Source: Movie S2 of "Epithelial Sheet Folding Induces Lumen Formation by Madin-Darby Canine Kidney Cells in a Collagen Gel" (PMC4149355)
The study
The authors grow sheets of Madin-Darby canine kidney (MDCK) cells on a soft collagen I gel, cover them with a second collagen gel, and film how the cells respond. They also test the roles of integrin-β1, Rac1, ROCK, cell polarity and substrate rigidity.

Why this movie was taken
It gives a high-resolution, three-dimensional view of cell shape in living cells after the overlay, to complement phase-contrast films. No inhibitor is mentioned. The cells are MDCK-CAAX, a stable line expressing Azami-green fused to the H-Ras CAAX motif; green marks the plasma membrane. Imaging is confocal (Leica SP5, 63× objective), with images about every 20 min. The printed clock runs from 0:00:00 to 21:54:08, apparently h:min:s. There is one panel; the last frame shows a white box outline that the paper does not explain. The scale bar length is not stated for the movie (20 µm in the related figure).

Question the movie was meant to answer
How do the shape and arrangement of the cells and the sheet change, if at all, after the collagen overlay?

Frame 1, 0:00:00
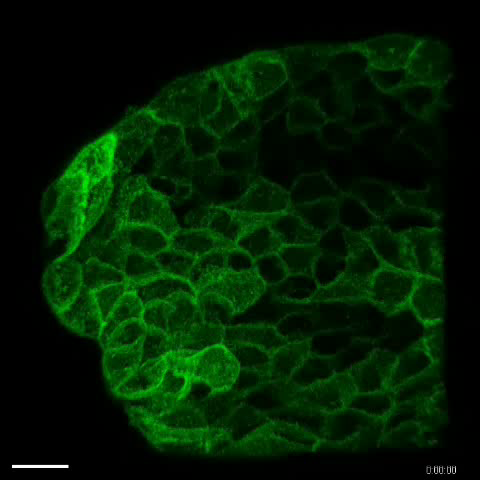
This is a continuous MDCK epithelium, the free margin of a sheet sandwiched between two collagen I gels. Such kidney cells normally hold together through cadherin junctions, with an apical surface facing fluid and a basal surface gripping matrix through integrins. The overlay puts collagen against the formerly free apical side, so cells may receive adhesion cues from above as well as below. The experiment asks whether that conflict changes cell shape, polarity or sheet architecture; in earlier work with overlaid MDCK cells, collagen contact prompted reorganization and lumen formation.

At the start the sheet is still cohesive. Azami-green-CAAX in the plasma membrane outlines closely packed, mostly polygonal cells, with shared borders running through the interior. The margin is smooth and convex in places, with no long protrusions reaching into the gel, and some cells there lie stretched along it, as if under tension, though that is a guess. Near the notch in the margin, outlines are rounded and overlapping, suggesting cells piled or tilted at different heights, or an edge already thickened. The brightest marginal cells probably express more reporter or present membrane face-on, so brightness alone does not show activation. One frame cannot reveal movement or polarity.

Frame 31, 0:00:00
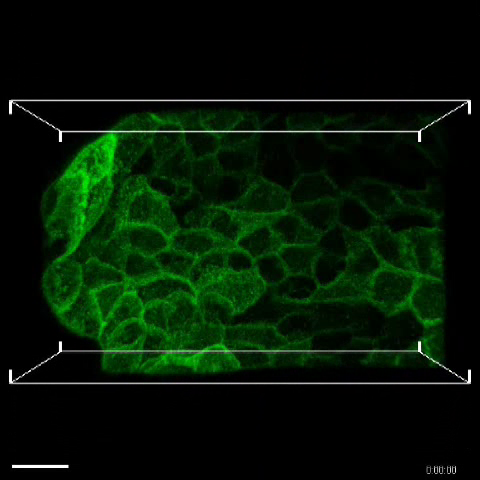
The epithelium has not changed: the clock still reads 0:00:00, and the same cells keep the same outlines, neighbours and junctions. The cells missing from two opposite flanks have been digitally trimmed from the three-dimensional rendering, as the box closes in, so their loss is not retraction, detachment or death. The new straight borders are cut faces through the tissue. The rounded free margin, with its bright elongated cell, is still the real contact between sheet and collagen.

The trimming probably prepares a side view, which matters because the outlines seen from above cannot show whether apical and basal surfaces are still distinct, or whether the sheet is one or several cells thick. The overlapping outlines near the notch, which I read earlier as possibly piled or tilted cells, could also be upper and lower membranes of the same cells superimposed. No response to the collagen overlay can be judged yet; this remains the starting state.

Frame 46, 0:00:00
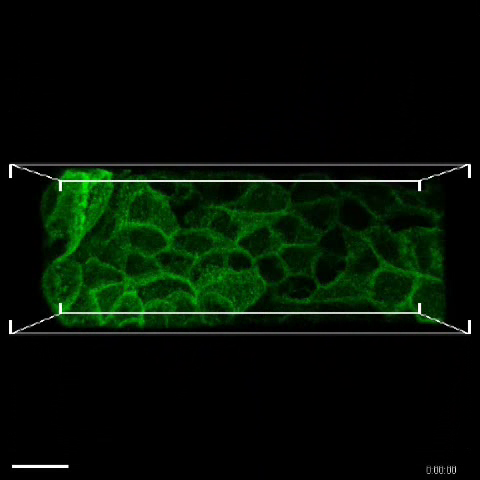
The epithelium is still in its starting state. The clock has not moved, and every cell left in view keeps its outline, its neighbours and its junctions, so no response to the collagen overlay has been recorded yet. The sheet looks narrower only because the digital trim has gone further. The bright marginal cell's new blunt end is a slice through it, not rounding or contraction, and its membrane signal beyond the cut is the cell's side seen in perspective.

The remaining strip runs from the free margin into the interior, so a side view could compare edge cells, which meet collagen at the margin as well, with cells surrounded by neighbours. Much of the group with overlapping outlines has been trimmed away, so whether those cells were stacked or simply show superimposed upper and lower membranes must be judged from the few that remain. Cell height, layering and apical-basal polarity are still unresolved from this angle.

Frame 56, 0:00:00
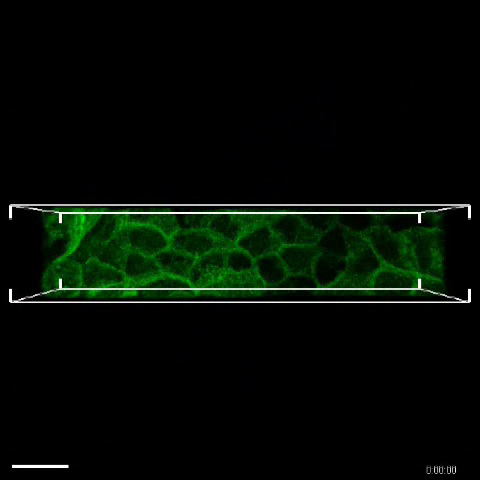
The epithelium is still at its starting point. The clock reads 0:00:00, and the cells left in view keep the same outlines, neighbours and continuous Azami-green-CAAX borders, so the further narrowing is digital trimming and not tissue contraction. The strip is now only a few cells wide, and most of the overlapping outlines have been cut away. It can no longer settle whether those particular cells were stacked.

The remaining interior cells give a useful baseline. Several have dark centres ringed by membrane signal, as expected where the view passes through the cell body. One larger cell is speckled across its face, probably because its upper or lower membrane is seen face-on, perhaps with microvilli or membrane vesicles. The dark centres should not be read as lumens: each fits within a single cell outline, and depth is still unresolved.

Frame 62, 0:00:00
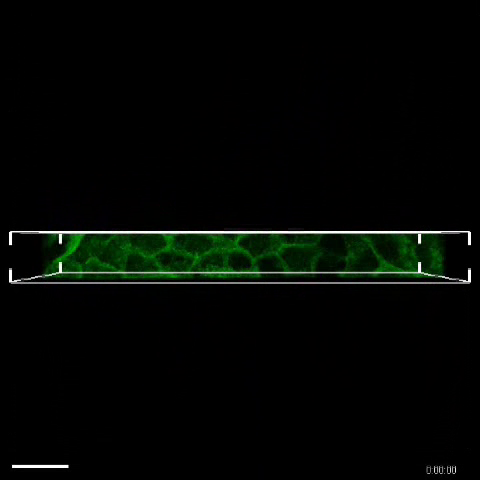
The epithelium is still in its starting state: the clock remains at 0:00:00, and the cells left in view keep the same neighbours and Azami-green-CAAX borders. The trim has reduced the view to a strip roughly two or three cells across. Cells that now look flattened have been cut through, not squeezed by the overlay, and most of the large speckled cell has been removed in the same way.

What survives is a transect from the curved free margin into the interior, where cells meet along continuous shared borders. Only the tapered tip of the bright elongated cell remains, set slightly inward, and within this strip dimmer, rounded cells form the actual edge. Most of the bright cell now lies in the trimmed flank, so it could later move into the strip from alongside. A section this narrow should make a side view easier to read, because fewer cells would overlap along the line of sight. From this angle, cell height, layering and the position of the apical surface remain unknown, so the strip supports neither a monolayer nor a stacked sheet.

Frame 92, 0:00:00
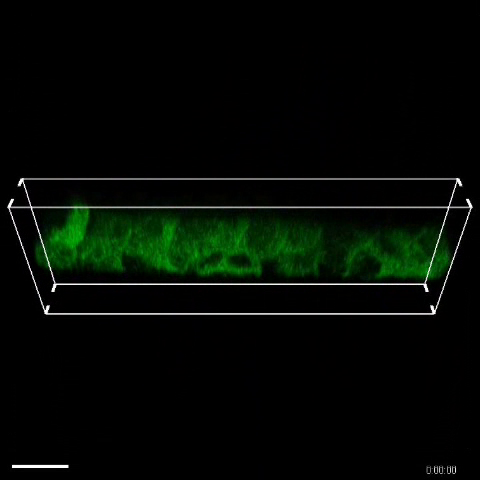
The epithelium is still in its starting state, with the clock at 0:00:00. The strip is being tilted, so the cells' apparent rise reflects the viewpoint and not growth. The tilt begins to reveal cell height: the cut face shows dark cell interiors side by side, bounded by Azami-green-CAAX membrane and sharing a fairly even lower boundary. No second tier of profiles is evident, so a single layer now seems more likely. The view is still oblique, though, and signal above these profiles may come from lateral walls further back.

The bright cell near the margin stands above its neighbours, perhaps because it is taller or bulges into the overlay, although confocal blur along depth exaggerates bright membranes. Dimmer, rounded cell material lies outside it and forms the strip's outermost edge. Membrane signal alone does not identify the apical surface, and the dark interiors are still not evidence of lumens.

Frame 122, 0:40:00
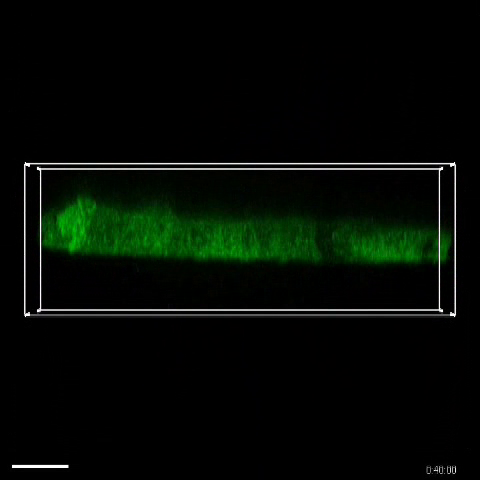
The epithelium is still a flat, thin sheet 40 minutes into the recording, but the first changes in cell shape have appeared near its margin. Seen edge-on at time zero, the sheet forms a band of fairly even height on a smooth base, which fits a monolayer, although cells overlapping along the line of sight prevent proof. The bright marginal cell spans most of that height and rises only slightly above its neighbours, so the oblique view made it look taller than it is.

By 0:40, this cell has become broader and more rounded, and the cells just inside it bulge modestly upward toward the overlay, while the interior stays low and level. Such early change at the margin could reflect new integrin contacts with the upper collagen and actomyosin remodelling, or just ordinary edge-cell motility; membrane signal cannot separate these. The sheet has not visibly folded, and no lumen is evident.

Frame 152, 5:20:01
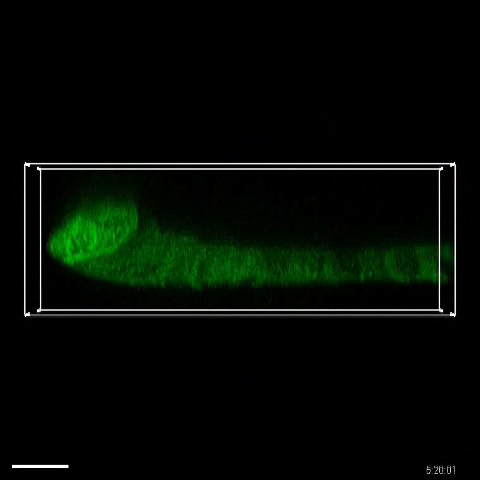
The sheet's margin is folding upward and back over the epithelium, turning the rounding at 0:40 into a change in sheet architecture. The bright marginal cell is still upright at 1:20. From 1:40 its upper part bulges inward, and by 3:00 the underside of the margin rises relative to the interior base. By 4:20 to 5:20 the bright profile lies obliquely above its neighbours as a smooth oval, and lateral membranes beneath it slant too, so several cells are tilting together rather than one cell being extruded. The bright profile nearly triples in area between 0:40 and 5:20, more than one tilting cell would explain, and a smaller ring shows inside it from about 3:20. Probably more of the bright cell, or a bright neighbour, is moving in from beside the strip.

Marginal cells probably use integrins to grip the overlying collagen and crawl onto it, while cadherin junctions pull followers along. Actomyosin contraction curling the edge could contribute; membrane signal cannot separate these. The interior mostly stays low and level, and its downward shift is probably gel or focus drift. One cell far inside does bulge at 1:00 to 1:20, by about a third of the sheet's height, then has largely settled by 1:40. This may be mitotic rounding or a passing shape change, and it starts no fold. The cells appear closely apposed within the fold, with no lumen evident.

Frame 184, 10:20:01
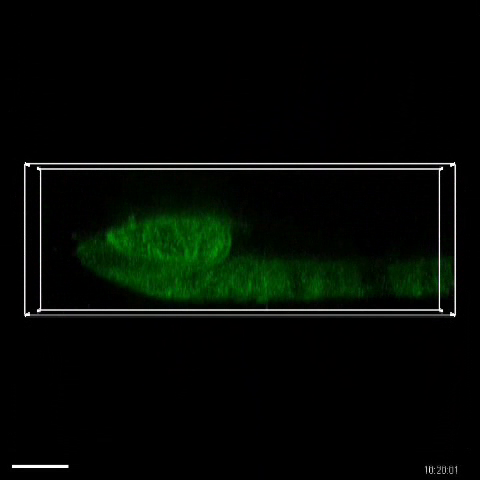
The margin has turned the fold into a two-layered flap that is advancing over the sheet. The bright profile swings from oblique to nearly flat by about 7:40, then lengthens slightly along the lower layer. By 10:20, dimmer cells occupy the bend behind it, supporting collective folding over single-cell extrusion. Part of the inward shift is shared by the bend and a dark interior landmark, so it may be sheet movement or drift, but the flap's front moves about three times as far as the bend.

The front is blunt and compact until about 9:40, when fainter membrane begins to reach ahead of its upper edge, beside the overlay. A thin spike on the upper surface persists from about 7:00 to 9:40 and keeps almost the same place while the flap slides forward, so it passes from the middle of the bright profile toward its rear. It looks anchored in the overlying collagen, perhaps as a retraction fibre or an adhesion to the gel. Integrin-based traction there, with followers pulled through cell junctions, fits this steady advance, though membrane signal shows no forces. Folding brings the formerly free surfaces face to face, leaving basal surfaces toward collagen, which could relieve the polarity conflict. Membrane lines within the bright profile, at 6:20 and again from about 9:20, suggest it holds more than one cell; overlap is also possible. No lumen is resolved.

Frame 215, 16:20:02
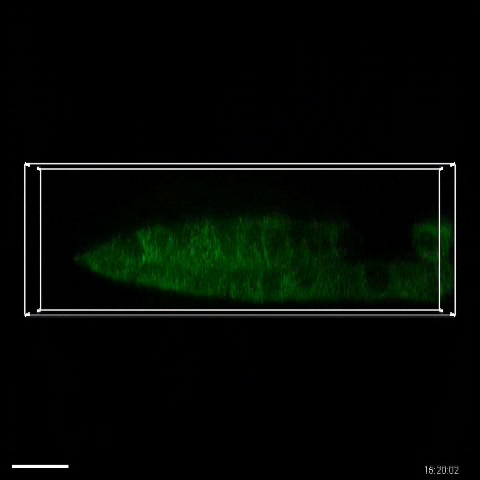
The folded margin is growing into a second epithelial layer over the first. The flap's blunt front becomes a clear overhang by 11:00 to 12:00, its upper edge reaching ahead along the overlay. This supports integrin-based crawling on the upper collagen, since simple curling would not favour that edge. The bend barely moves while the front advances, so this is real extension, and its speed after 13:40 is about half of what it was before.

A dimmer cell lies ahead of the bright ones by 12:00, and by 12:40 several upright lateral membranes divide the upper layer. This favours multiple cells in the earlier bright profile and suggests followers moving in through the bend or from beside the strip, though division is possible. The upper cells are now at least as tall as those below, consistent with a restored columnar arrangement.

From 12:20, other cells enter above the far interior and edge toward the flap, probably an opposing fold. A gap remains at 15:20. The layers look closely apposed; dark interiors do not establish a lumen.

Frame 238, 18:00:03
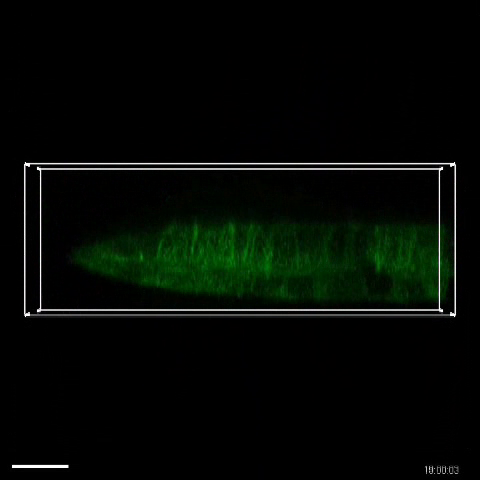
The two folds have met above the original sheet, making the upper epithelial layer nearly continuous by 19:00. The gap is still open at 15:40. By 16:00 to 16:20 faint membrane signal bridges it along the overlay while space remains beneath, and the opposing cells form an overhanging wedge whose upper edge leads. The gap then fills downward, at mid-height by 16:40 and near the lower layer by about 17:20. Closing first on the collagen side supports crawling on the overlay, with the incoming fold covering most of the remaining distance. By 18:00 the upper surface is level across the seam and stays so at 19:00; cadherin junctions may be forming there, though membrane contact does not prove sealing.

The bright upper cells have moved inward by about half a cell width while the bend stays nearly fixed, with dimmer cells behind them. This modestly supports the idea that followers feed the layer through the fold. A membrane line between the layers near the bend probably marks apposed, formerly free surfaces. The dark pocket beneath the seam sits within the lower layer, where a dim cell has stood throughout the recording, so it is most likely that cell, although trapped space or an early lumen cannot be excluded.

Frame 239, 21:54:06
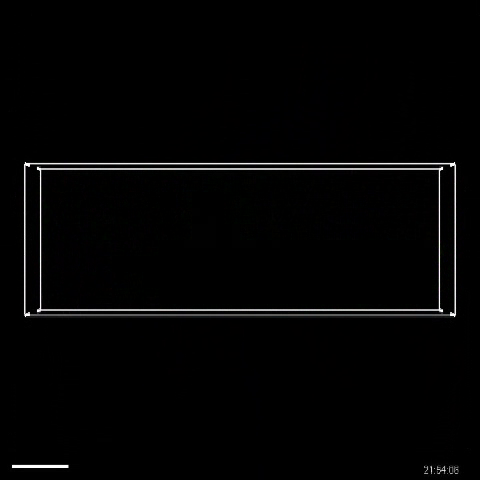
The epithelium's state at 21:54 is unknown, because this frame holds no Azami-green-CAAX signal at all and so can't be read as cell loss. Dying, detaching or bleaching cells would be expected to leave membrane fragments or dim outlines, yet both layers are missing together while the box stays in place. The clock has also jumped nearly three hours, off the 20-minute rhythm, so this is most likely an empty time point at the end of the rendering, although a failed acquisition or the tissue leaving the imaged volume can't be excluded.

The last evidence is therefore the sheet at 19:00, with opposing folds joined into a nearly continuous upper layer above the original one. That supports collective folding of a cohesive epithelium after overlay, probably with integrin-based crawling on the upper collagen and followers drawn through cell junctions. Whether the seam sealed, the apposed surfaces became apical, or the dark pocket is anything more than a dim lower cell remains unresolved here.

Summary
MDCK cells form a cohesive epithelium that normally has matrix on one side and a free apical surface on the other. Collagen overlay gives them matrix on both sides. At 0:00:00 the cells form a flat, probably single-layered sheet. By 0:40 marginal cells have rounded and bulge slightly upward. From 1:40 the bright marginal cell bulges inward, by 3:00 the margin is lifting, and by 5:20 it lies obliquely above its neighbours. By 10:20 the margin is a compact flap over the original sheet. From about 9:40, and clearly by 11:00–12:00, its upper edge leads along the overlay, and by 12:40 upright lateral membranes divide the upper layer into several cells. An opposing fold enters from 12:20. The two first bridge along the overlay at 16:00–16:20, the space beneath fills by about 17:20, and a nearly continuous upper layer remains at 19:00. Probably, marginal cells pull on the upper collagen through integrins while cadherin junctions draw followers along; this movie tests neither. In other MDCK overlay work, blocking integrin α2 inhibited tubulocyst formation (PMC3089628). The frame at 21:54 contains no tissue signal and is uninterpretable; the recording then replays from 0:00.

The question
The movie answers the question clearly for sheet architecture and partly for cell shape. After overlay, the flat sheet folds at its margins and becomes two layers: compare 0:40 with 5:20, 10:20 and 19:00. Marginal cells go from upright to tilted to lying over their neighbours, and upper cells become at least as tall as those below by about 12:40–15:20. Lower interior cells change little, apart from brief bulging of single cells at 1:00–1:20. Overlap along the line of sight, blur in depth and bright cells entering from beside the strip limit individual outlines. Without a no-overlay control, the movie cannot prove that collagen caused the folding. Polarity reversal, seam sealing and lumen formation remain unresolved.

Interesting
First, interior cells presumably contact the overlay too, yet none starts a fold here, while the margin does. A free edge may be needed. The paper's phase-contrast films agree: a front sweeps inward from the whole margin of an intact sheet, and in a ring-shaped sheet another spreads from the cut inner edge. Fairly confident; the missing test is an overlaid sheet with no edge at all.

Second, the bend barely moves from about 11:00 to 19:00 while upper cells advance. Cells may pass through a nearly stationary hinge, although the bright cells shift only modestly after 15:20, and division or entry from beside the strip could contribute. Moderately confident; track nuclei in mosaic sheets, block division, and measure collagen displacement with beads.

Third, the opposing folds join first along the overlay, and the space beneath closes over the next hour or so. Crawling on collagen may bring the edges together before the tissue beneath closes. The closure order is fairly secure, but a trapped lumen is speculative, because the dark pocket left under the seam matches a dim lower cell present throughout. Image E-cadherin, ZO-1 and podocalyxin, with a fluid tracer to test sealing.

